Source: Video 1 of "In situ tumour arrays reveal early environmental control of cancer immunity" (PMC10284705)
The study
The authors use a laser to make an array of pores in the skin of the mouse ear, seed fluorescent tumour cells into the pores, and follow the individual tumours and the T cells around them by live imaging.

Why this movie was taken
It accompanies experiments comparing T cells of different antigen specificity. It shows one tumour in a living mouse by two-photon microscopy. The tumour is made of KPP cells (a mouse pancreatic cancer line) expressing BFP (blue). Two T cell populations are labelled: OT-I T cells with tdTomato (red), which all recognise one antigen, ovalbumin, and wild-type T cells with GFP (green), which have mixed specificities. Colours are inferred from the fluorophore names. The caption does not give the host mouse strain, the day after implantation, or whether these tumour cells express ovalbumin. Single panel; the printed clock (h:min:s) runs from 0:00:16.5 to 0:23:58.4, with about 12 s between distinct frames (estimated). Scale bar 50 µm.

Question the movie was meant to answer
Where are the two T cell populations relative to the tumour cells, and how does each behave over this period?

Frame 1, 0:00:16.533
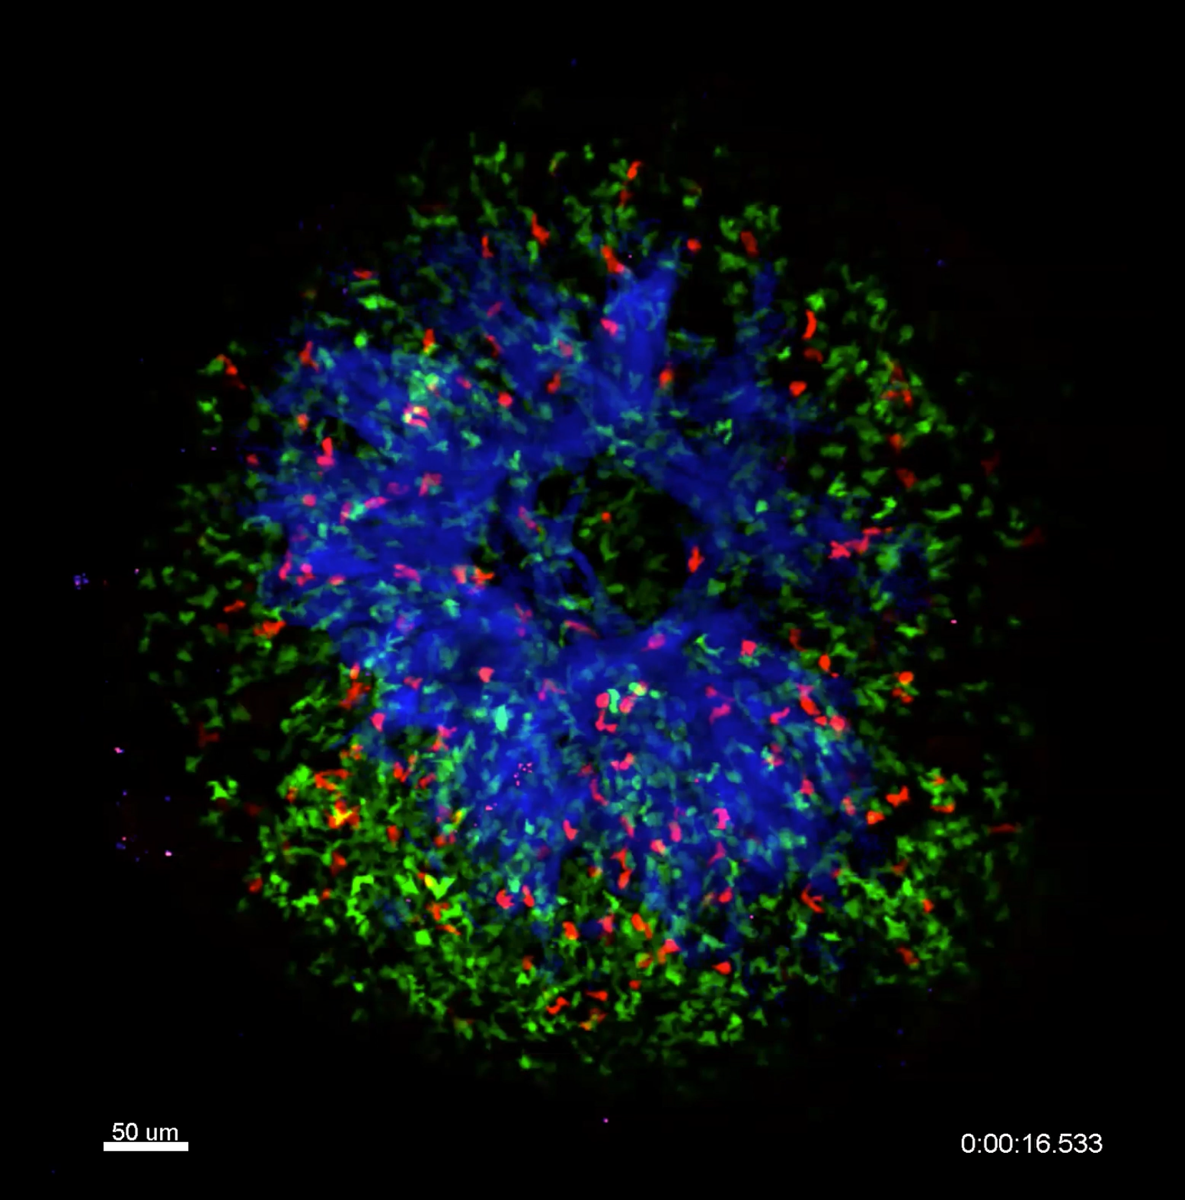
This is a small pancreatic-cancer implant in living ear skin, already heavily infiltrated by T cells. BFP-labelled KPP cells form a lobed mass roughly 330 by 450 µm, with strands reaching outward and around a central gap about 80 µm wide. The gap has little tumour signal but holds a number of dim wild-type cells and an OT-I cell; it could be the remnant of the pore, a dead core or stroma, and one frame cannot tell.

T cells in tissue generally crawl by amoeboid movement, scanning cell surfaces with their receptors, and tend to slow or stop when they meet their antigen. OT-I cells are CD8 T cells that recognise an ovalbumin peptide on the MHC class I molecule H-2Kb, whereas the wild-type population carries many receptors. In another mouse pancreatic tumour, OT-I cells spent more time arrested when the tumour carried ovalbumin (PMC9913970). The movie can therefore compare where each population sits and how it moves, but arrest of OT-I cells would mean antigen recognition only if this tumour presents ovalbumin, which is not stated.

Wild-type cells are the more numerous, forming a cuff that is thickest along one flank and also overlapping the tumour. The sparser OT-I cells are scattered through both cuff and tumour, so neither population is excluded, although some overlap may come from cells lying above or below the mass. Many cells of both populations are elongated or irregular, suggesting motility, while some OT-I cells are rounder, perhaps paused.

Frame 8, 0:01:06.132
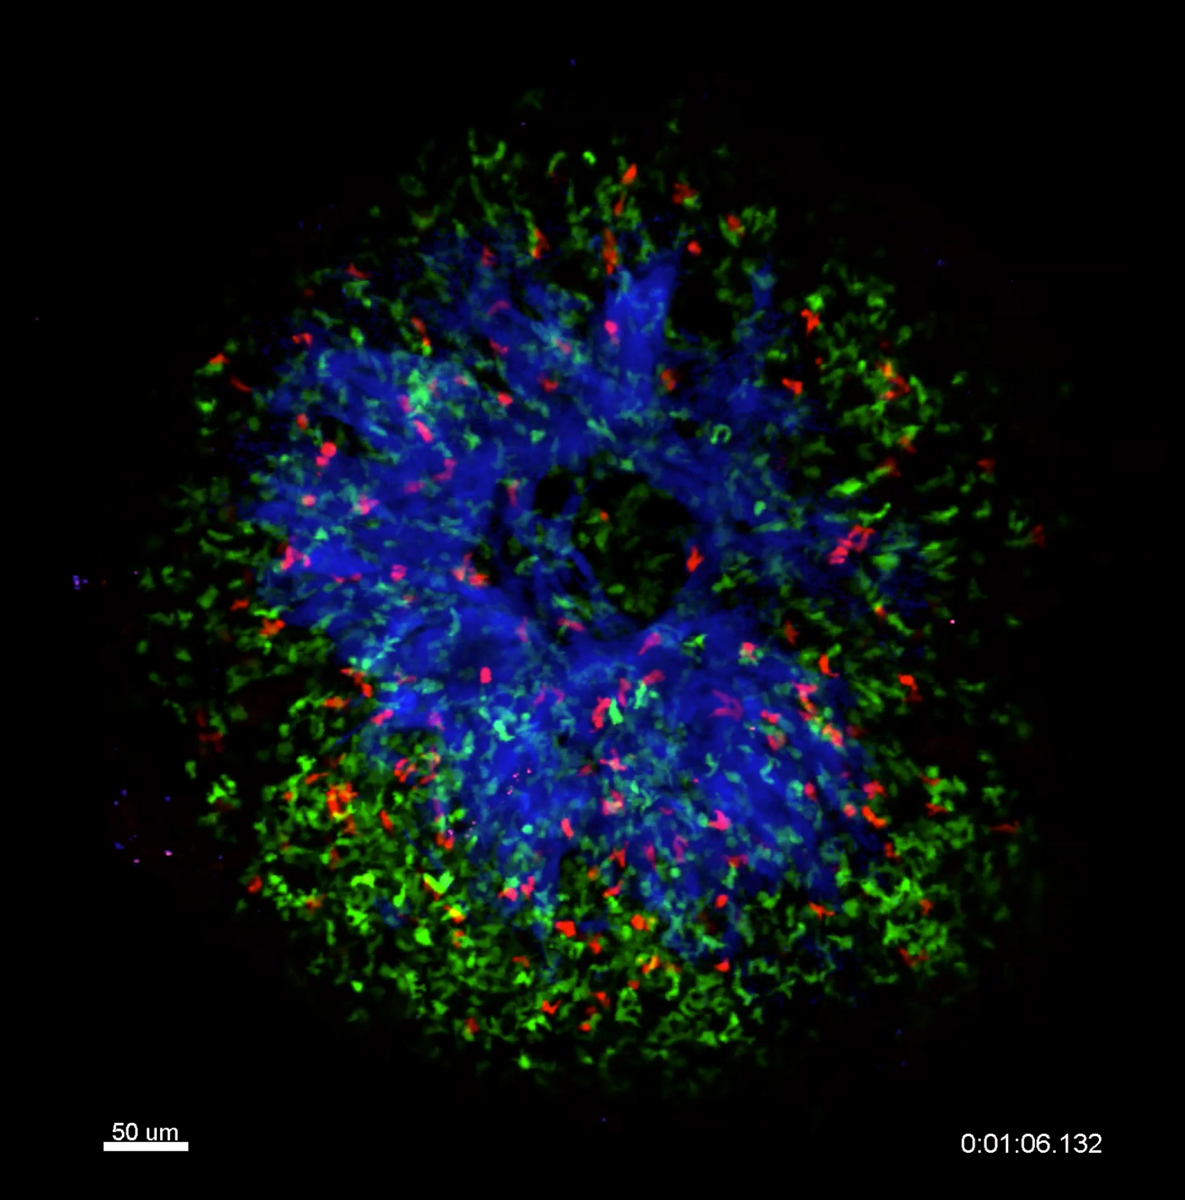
T cells of both populations are actively crawling and reshaping, while the tumour they move through holds still. The KPP lobes, the strands and the rim of the gap keep their outlines, so the rearrangement is not tissue drift. Many T cells have bent, stretched or shifted by up to about a cell length, in the cuff and over the tumour alike. Such changes within a minute fit amoeboid migration, probably driven by actin protrusion and myosin contraction. All the change appears in one late step, because the images repeat before it, so speeds cannot yet be read reliably.

Motility varies within each population. An OT-I cell on the gap rim and a branched wild-type cell just below it barely move. In the mixed cluster deeper in the lobe, rounded OT-I cells give way to elongated ones beside wild-type cells, though identities are uncertain across the step. Rounding alone is therefore weak evidence of arrest, and no difference between specificities is evident yet.

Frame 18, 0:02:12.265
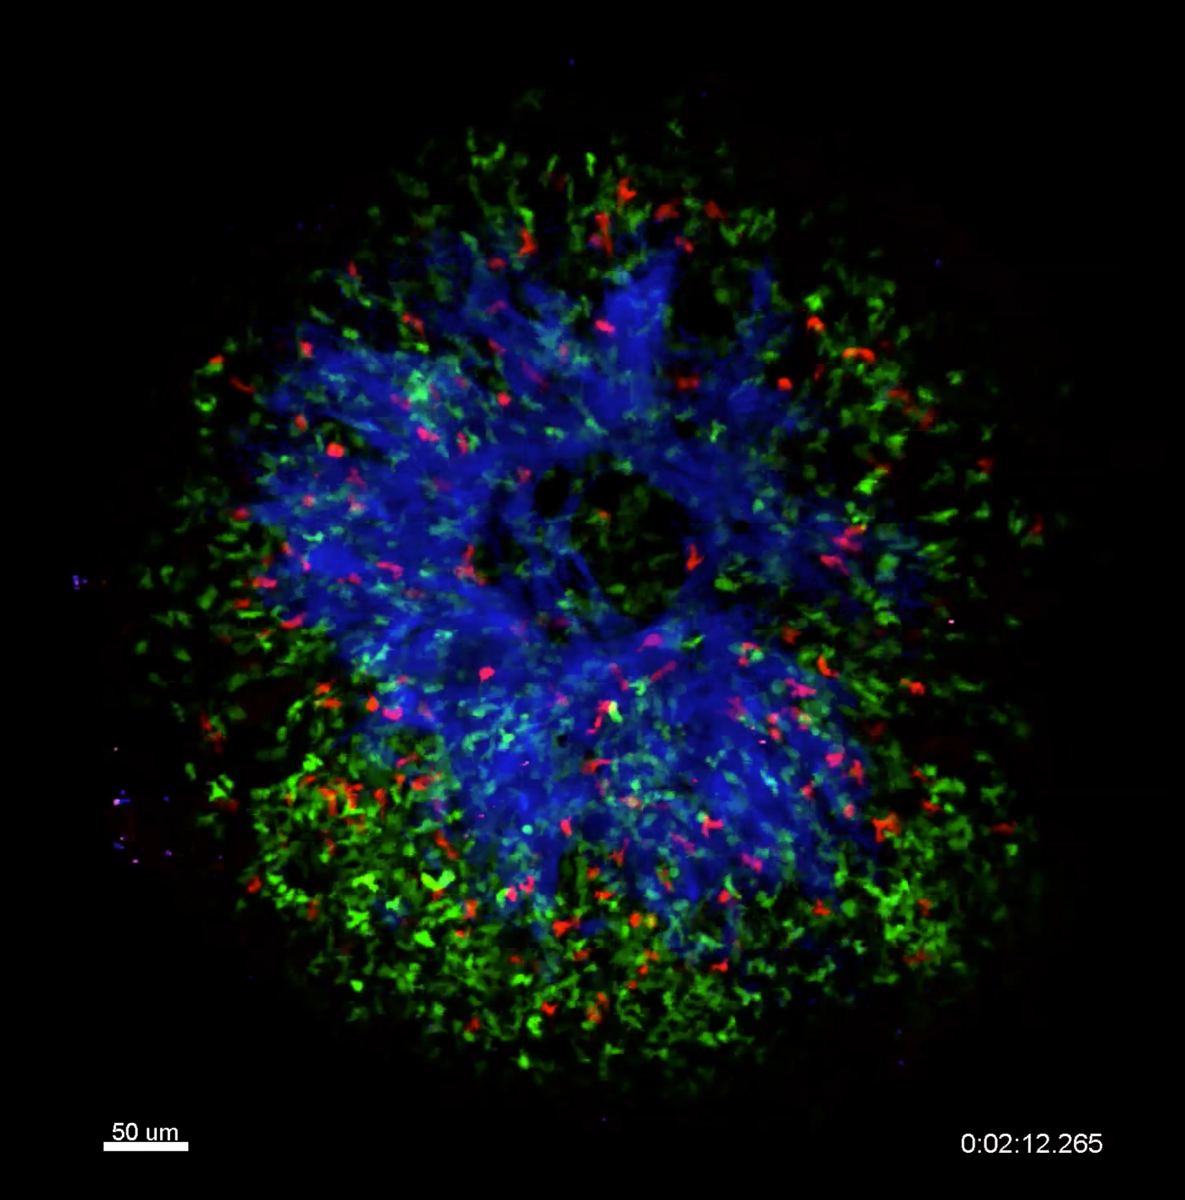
Both T cell populations keep crawling through a stationary tumour, with mobile and near-stationary cells side by side in each. The KPP lobes and gap hold their outlines, while loose OT-I groups beyond the gap and in the cuff spread apart or change arrangement, so at least some of these clusters are transient. Meanwhile the OT-I cell on the gap rim, a compact OT-I cell below the gap and a V-shaped wild-type cell in the cuff have barely moved. Since slow cells occur in both populations, slowness alone does not indicate ovalbumin recognition; adhesion, confinement or other contacts could also hold them.

Inside the lower lobe, an OT-I cell and a wild-type cell that lay against each other at 1:06 now partly overlap, perhaps touching or merely stacked in depth.

The picture again changes in one step about 66 s after the last, so that is probably the real sampling interval. If so, apparent shifts of 7–14 µm suggest roughly 6–13 µm/min. That is at or above the 5–8 µm/min averages reported for OT-I cells in an ovalbumin-expressing mouse pancreatic tumour (PMC9913970), though identities across the step are uncertain.

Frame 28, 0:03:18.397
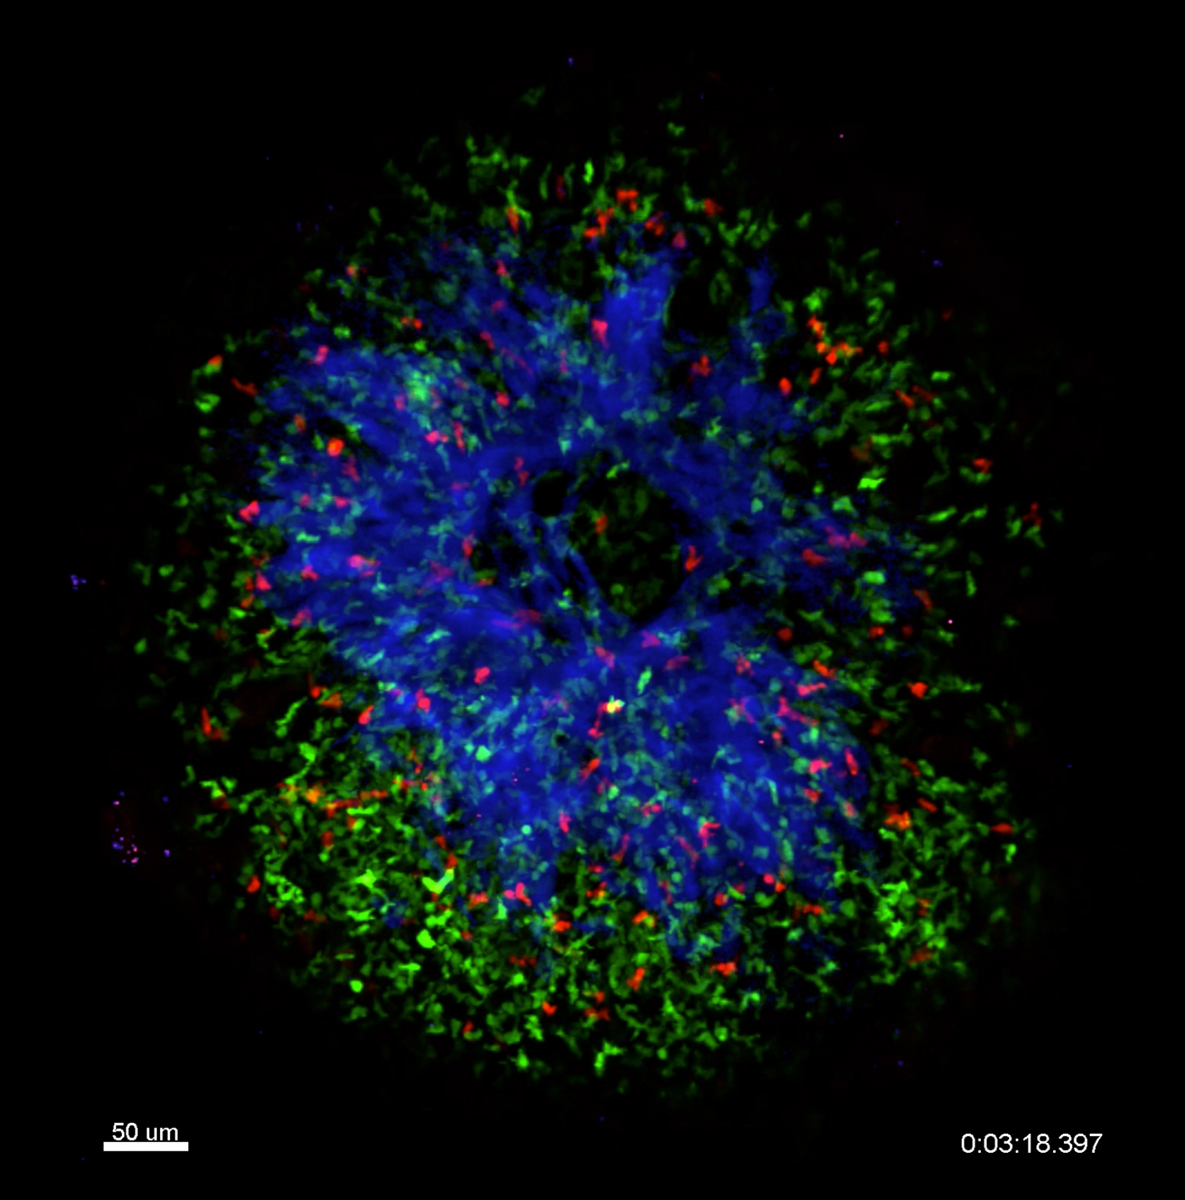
T cells of both populations continue to reposition within a stationary tumour, and OT-I cells gather as well as disperse. In the cuff on the flank beyond the gap, two or three OT-I cells have become a loose group of about five or six. Neighbours probably crawled in, or cells rose into the imaged depth. On the opposite flank, a clumped OT-I group has strung out into a row, perhaps along a shared path such as a collagen fibre or vessel, which are unlabelled here.

The overlapping OT-I and wild-type cells in the lower lobe still coincide, and the wild-type cell has become more compact. Persistence over a minute makes chance passing less likely, but stacking in depth remains possible.

The OT-I cells on the gap rim and just below it stay put. The V-shaped wild-type cell also stays in place but extends one arm, so a cell that is not travelling can still probe its surroundings.

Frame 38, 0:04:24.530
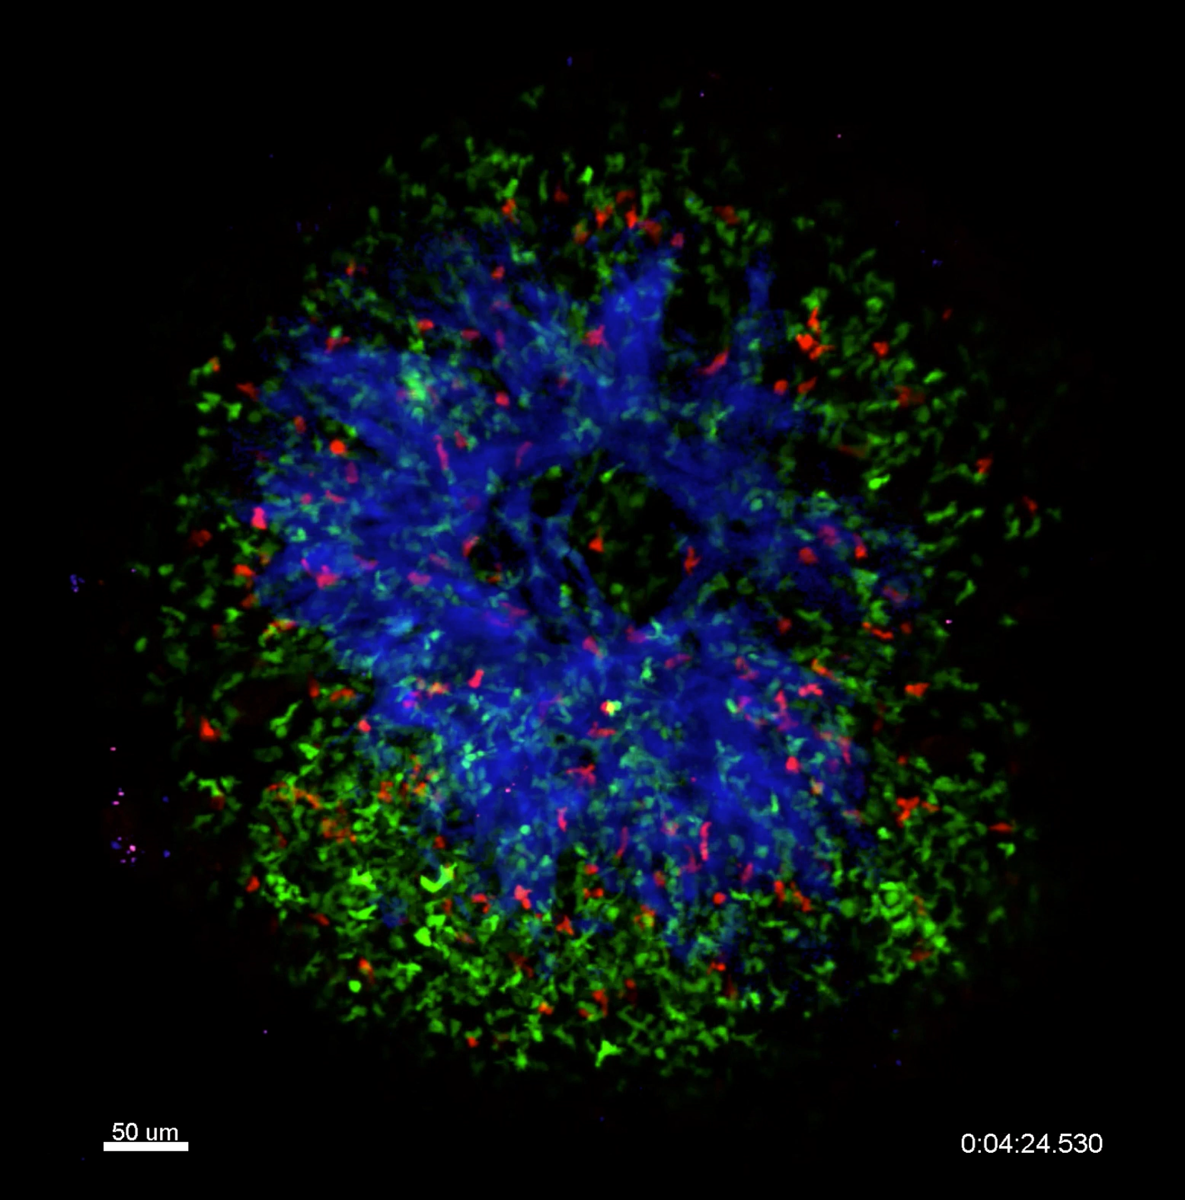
OT-I groups keep forming and dissolving while individual cells crawl through the tumour. The OT-I row in the cuff has broken into scattered cells, so any alignment along a shared path was brief. The group on the opposite flank persists but is rearranged, with a few cells bunched tightly and others apart. Inside the gap, an OT-I cell seems to have shifted about 12 µm, or about 11 µm/min if it is the same cell. Several OT-I cells within the lobes are now drawn out into streaks, as expected of cells squeezing between tumour cells.

The pair in the lower lobe still mostly overlaps, with the OT-I cell showing on one side and the wild-type cell on the other, their centres only 2–3 µm apart. They have been close for about three minutes, which favours contact over chance passing, although stacking in depth remains possible and any purpose is unknown. A rounded OT-I cell in the lobe, the one on the gap rim and the V-shaped wild-type cell remain in place.

The main KPP lobes hold, but strands crossing the gap look slightly altered, possibly from a small depth shift that could also make some T cells appear or vanish.

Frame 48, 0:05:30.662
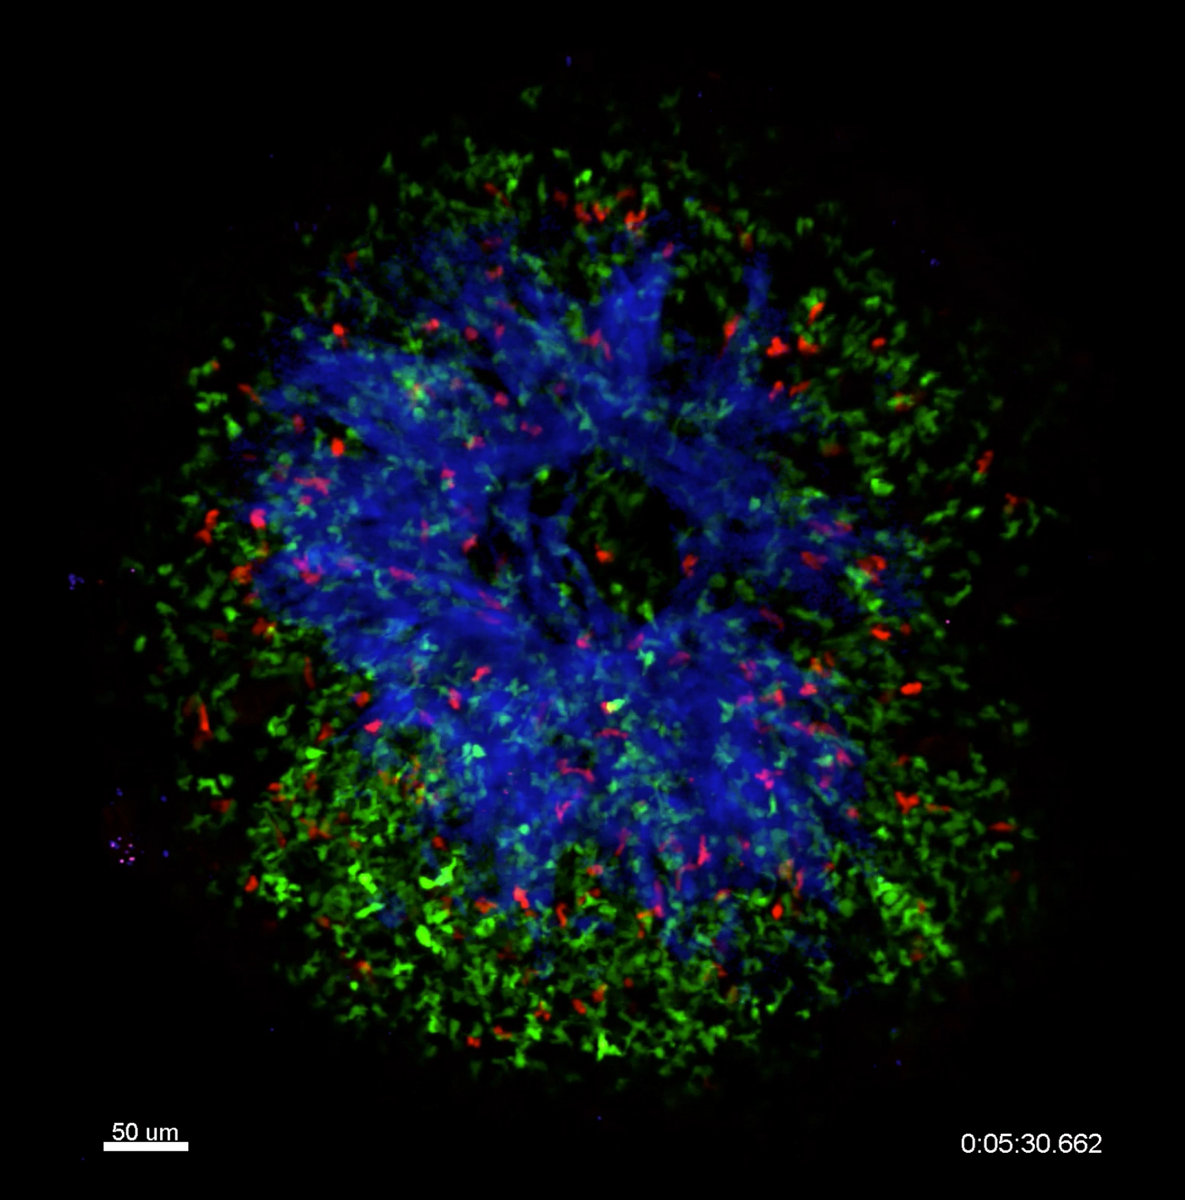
Contacts between T cells last for very different times here: OT-I groups break up within a minute, while one mixed pair persists. The tight OT-I bunch in the cuff beyond the gap has loosened into separate cells 15–25 µm apart, so these cells were probably crossing paths or briefly sharing a site rather than being held together. By contrast, the OT-I and wild-type cells in the lower lobe still overlap after more than four minutes close together, although the wild-type cell has spread to one side. This strengthens the case for contact, which a shared neighbour or confinement could explain as well as signalling.

Individual OT-I cells also switch shape. Some streaks in the upper lobe have given way to compact forms, while a compact cell in the outer cuff appears to have stretched out, consistent with crawling that alternates between extension and retraction. The OT-I cell inside the gap moves only about 8 µm, and the one on its rim stays put. The main KPP lobes hold, and neither T cell population shows a net shift toward or away from them.

